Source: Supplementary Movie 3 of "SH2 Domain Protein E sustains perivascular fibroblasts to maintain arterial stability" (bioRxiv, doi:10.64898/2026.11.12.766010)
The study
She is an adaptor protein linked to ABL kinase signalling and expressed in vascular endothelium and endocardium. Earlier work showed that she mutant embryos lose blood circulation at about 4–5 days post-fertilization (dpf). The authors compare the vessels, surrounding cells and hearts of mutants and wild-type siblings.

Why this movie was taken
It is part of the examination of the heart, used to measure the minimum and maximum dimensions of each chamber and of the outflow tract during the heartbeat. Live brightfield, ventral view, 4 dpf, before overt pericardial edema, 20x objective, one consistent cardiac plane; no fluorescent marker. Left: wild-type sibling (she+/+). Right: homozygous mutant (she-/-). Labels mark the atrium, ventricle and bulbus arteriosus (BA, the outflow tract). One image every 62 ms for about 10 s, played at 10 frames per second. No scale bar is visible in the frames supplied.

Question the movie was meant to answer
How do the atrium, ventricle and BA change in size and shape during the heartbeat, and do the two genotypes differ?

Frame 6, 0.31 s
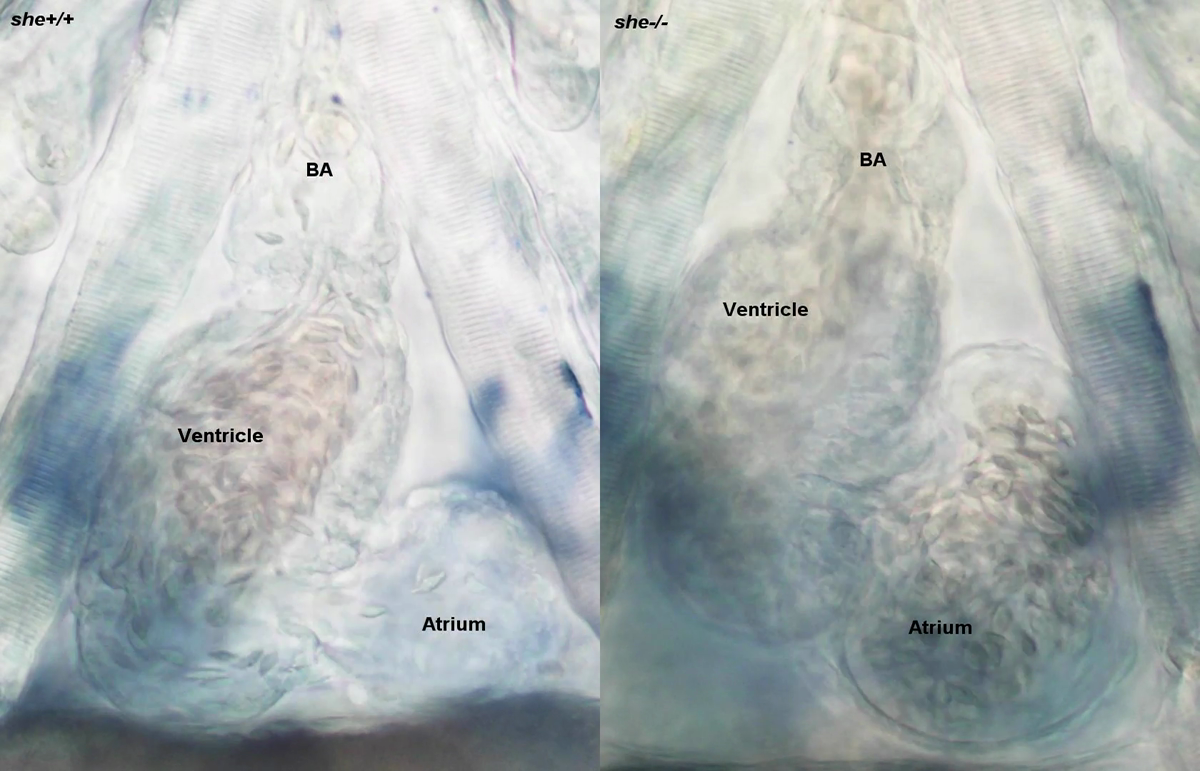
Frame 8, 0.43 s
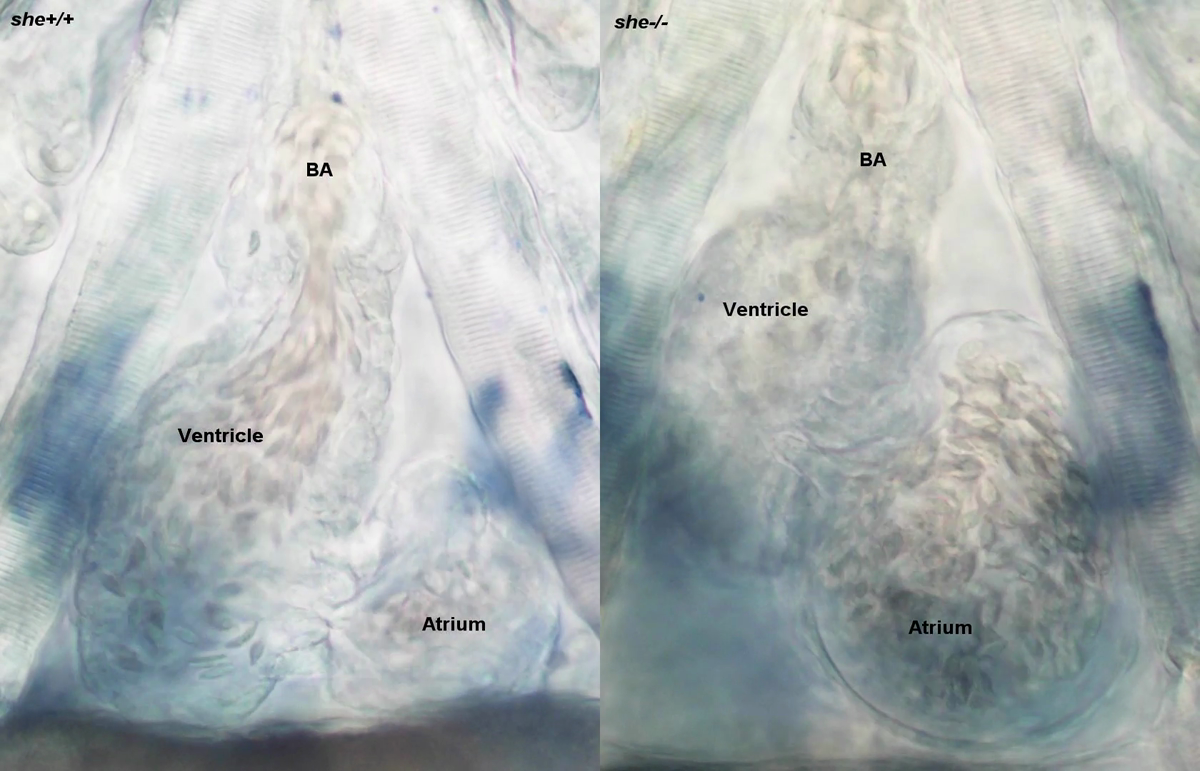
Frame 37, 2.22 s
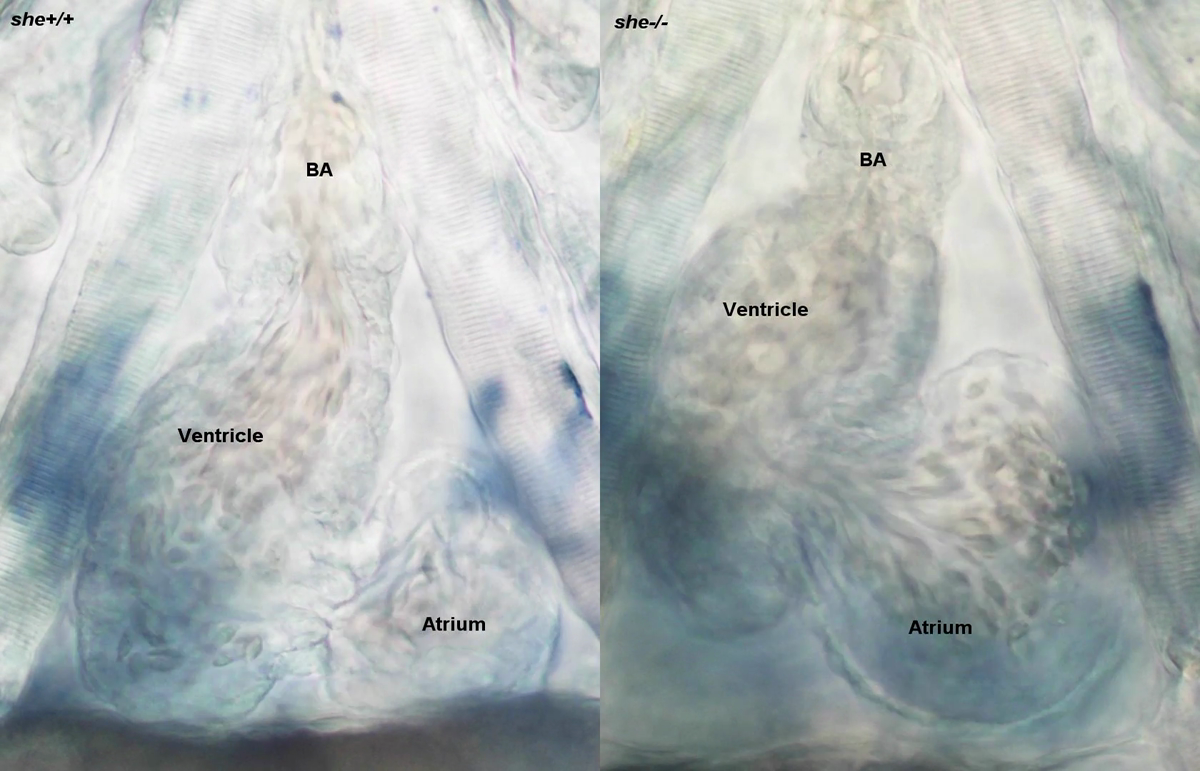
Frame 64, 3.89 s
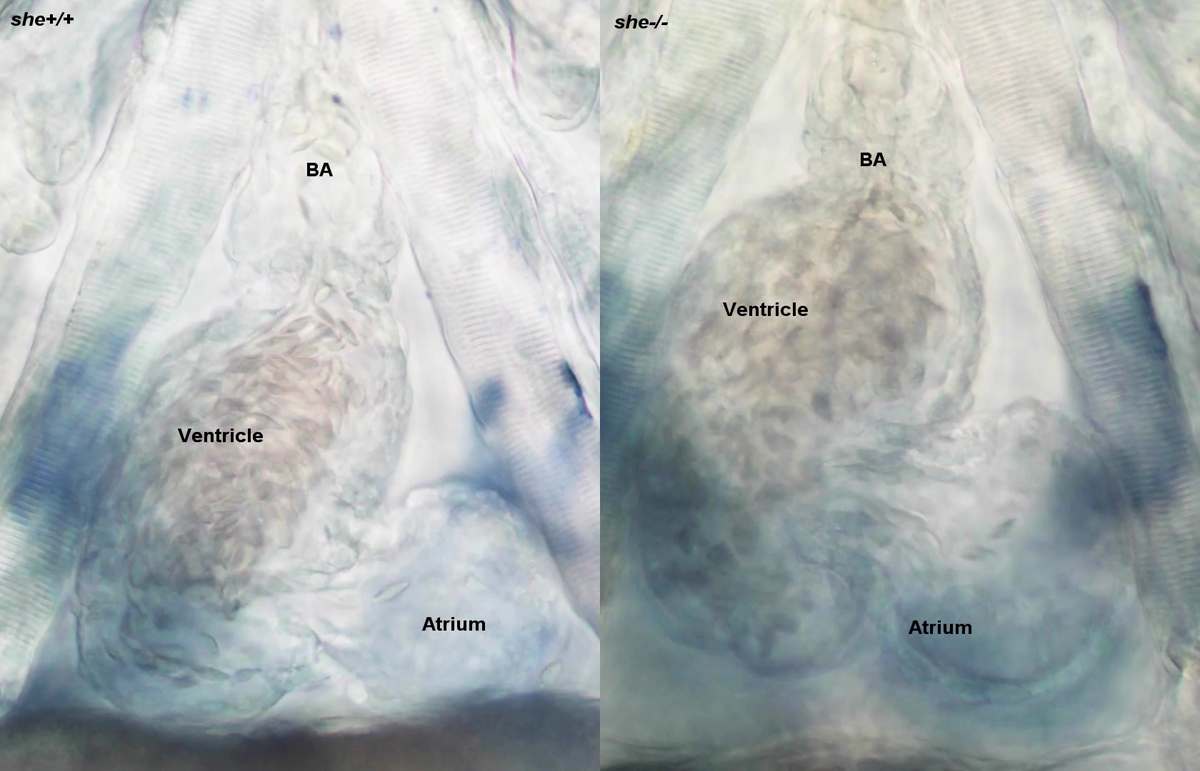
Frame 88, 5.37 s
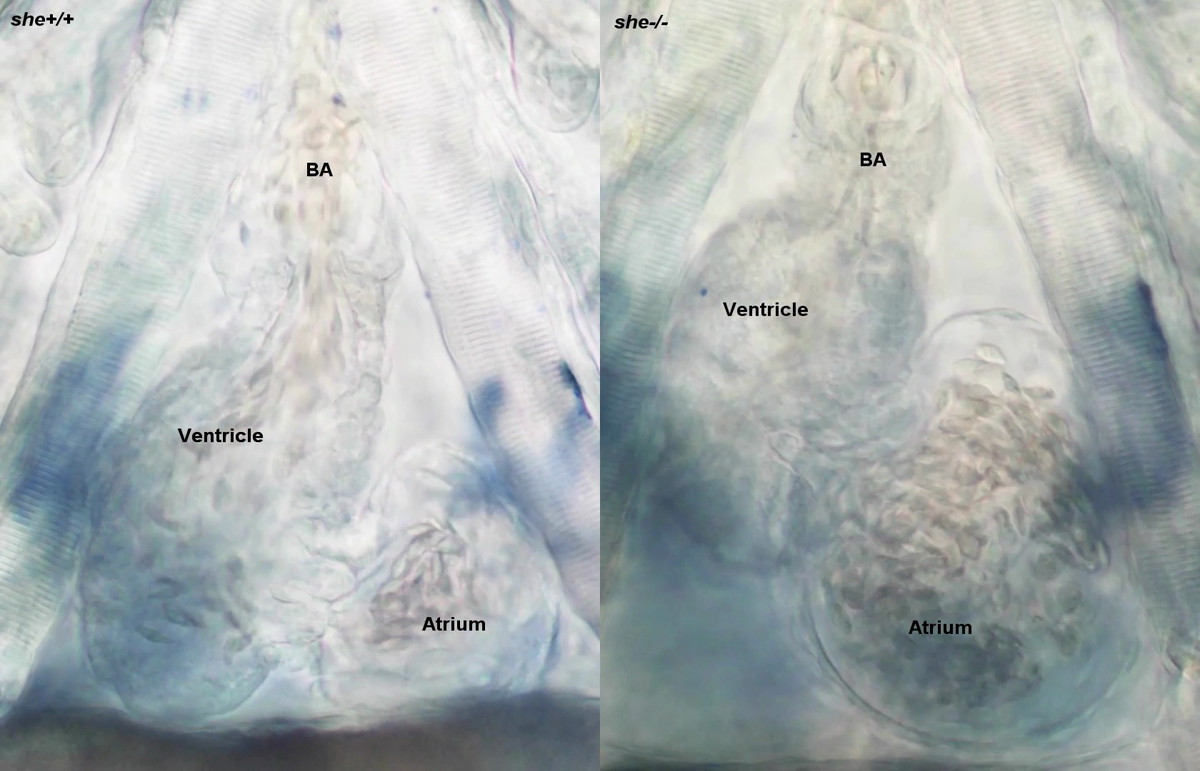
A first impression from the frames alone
The mutant atrium refills before its ventricle has visibly emptied. Seen: erythrocytes already pack the lateral part of the mutant atrium while the ventricle still looks full (frames 5, 65, 79, 125, 158). At nearly matched phases (frames 65 and 158) the sibling's atrium is still almost clear. No backward jet crosses the canal in these frames, and the first cells lie away from it. Inference: inflow is probably venous and starts as soon as the atrium relaxes, driven by a raised filling pressure. A second, less obvious option is sloshing: atrial contraction may push some blood back into a distended sinus venosus, which then returns it within a frame or two. Either could be an early sign of circulatory failure before edema. Leakage through the atrioventricular valve is not excluded at 62 ms sampling.

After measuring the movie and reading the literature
One mutant atrium refills unusually fast at first
In the one she-mutant zebrafish that could be measured, the enlarged atrium is already about 40-50% refilled with blood while the ventricle is still about 75-90% full, against 3-30% in two normal siblings, and the blood front appears on the side away from the valve.

Three tests this claim needs could not be run: a second mutant, a view of the venous inlet, and a pressure measurement. All that follows rests on 1 mutant and 2 siblings.

An embryonic atrium empties into the ventricle and refills while the ventricle ejects. The first reader saw this refill advanced in the she mutant, starting away from the valve.

The observation holds. I folded about two dozen beats per heart by phase and compared both chambers in the same frames. When the ventricle has fallen to 0.9 of its range, the mutant atrium is at 0.39 and the sibling's at 0.14; at 0.75, 0.52 and 0.30. All 5 named frames fit (atrium 0.37-0.52). Grey and blue intensity agree. A second sibling in Movie 4 gives 0.03 and 0.11.

Several results limit it. With the ventricle nearly full, single frames of the two genotypes overlap. Total refill time, empty time and emptying time do not differ clearly. The two siblings differ from each other, late in ejection by as much as the gap to the mutant. The onset differs little (28 v 7 ms), and less after allowing for a rolling shutter. Refilling during ejection is normal: both siblings do it. What remains is speed: 10 to 50% takes 45 ms in the mutant and 83 ms in the sibling.

Within the same image rows, blood in the mutant rises laterally while the canal side stays at baseline (pooled by phase). This argues against the published valve backflow as the source of the first front. Later backflow, or a jet outside the plane, is not excluded, and a few cells lie near the canal mouth. An apparent caudal start is not secure, because row-by-row exposure could mimic it. The sibling fills medially first, so part of the lateral contrast may be position.

The best reading is rapid venous filling of a dilated atrium. The venous source is inferred. Raised pressure, compliance and recoil cannot be told apart, and sloshing is untested because the inlet is hidden. Position or individual variation remains a serious rival.

The paper plots dilation, distensibility and AV backflow from this experiment (Fig. 8); no passage found gives refill timing. Atrial filling by relaxation and during ventricular ejection is established in humans (PMC8955277). This is a new case of a known kind, seen in one fish. The authors' recordings of 14 siblings and 23 mutants could test it.

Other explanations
1. Backflow through the canal. For: the paper scores it in over 90% of 18 mutants and about a quarter of 12 siblings (Fig. 8N, read by eye), in ventricular systole; a few cells lie near the canal mouth. Against: canal side stays at baseline while lateral blood reaches 0.66. A jet outside the plane is not excluded. Source of the first front 0.15; some later contribution 0.5.
2. Sloshing into the sinus venosus and back. For: quick return from the side away from the canal. Against: no reversed movement seen; streaks during emptying converge on the canal. The inlet is hidden, so this is untested. Contributing: 0.2.
3. Position, plane or individual variation. For: one mutant; the siblings differ from each other; the sibling in this movie fills by a medial-first route. Against: both siblings lie below the mutant at every level, and out-of-focus blood also contributes to the colour signal. As main cause of the difference: 0.4.
4. Rolling shutter. Between chambers, too small to remove the fill difference; within the mutant atrium it could mimic the caudal-first order and slightly alter the 10-50% time. Main cause: 0.05.

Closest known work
Nearest opened: PMC8955277 (by keyword), human left-atrial review: early reservoir function is active atrial relaxation and the atrium fills during ventricular ejection. Same kind of event; human, no she. Left as new: only the faster first half of refill in one she mutant and its front away from the valve.
Source preprint (read in part): same movie; dilation, distensibility, AV backflow; no refill timing found.
PMC8779957 (opened by keyword): zebrafish under raised afterload; more retrograde flow, earlier AV junction opening at 56 hpf; no atrial refill timing in the passages.
PMC2773122 (opened by keyword): reversing AV flow; ventricular filling and valves.
PMC12586624 (opened by keyword): zebrafish valve disease with atrial dilation and regurgitation at later stages.
PMC10798624 (opened by keyword): earlier she paper; edema and circulation loss.
PMC8284633, PMC3790852: titles and openings only.

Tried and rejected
Texture as a fill measure: opposite trends within the sibling atrium. Wall kymographs in Movie 3: phases too clustered. Movie 4 mutant intensity: no clean ventricular cycle; its wall traces mix filling with whole-heart movement, and the streaks at its canal could be backflow or wall motion. Movie 2 cardinal vein: inspected by image and kymograph only; no usable reflux signal. 'Refills before the ventricle has emptied' as a mutant trait: rejected, since both siblings also refill during ejection. Caudal wall as first entry: withdrawn as insecure because of possible row-by-row exposure.

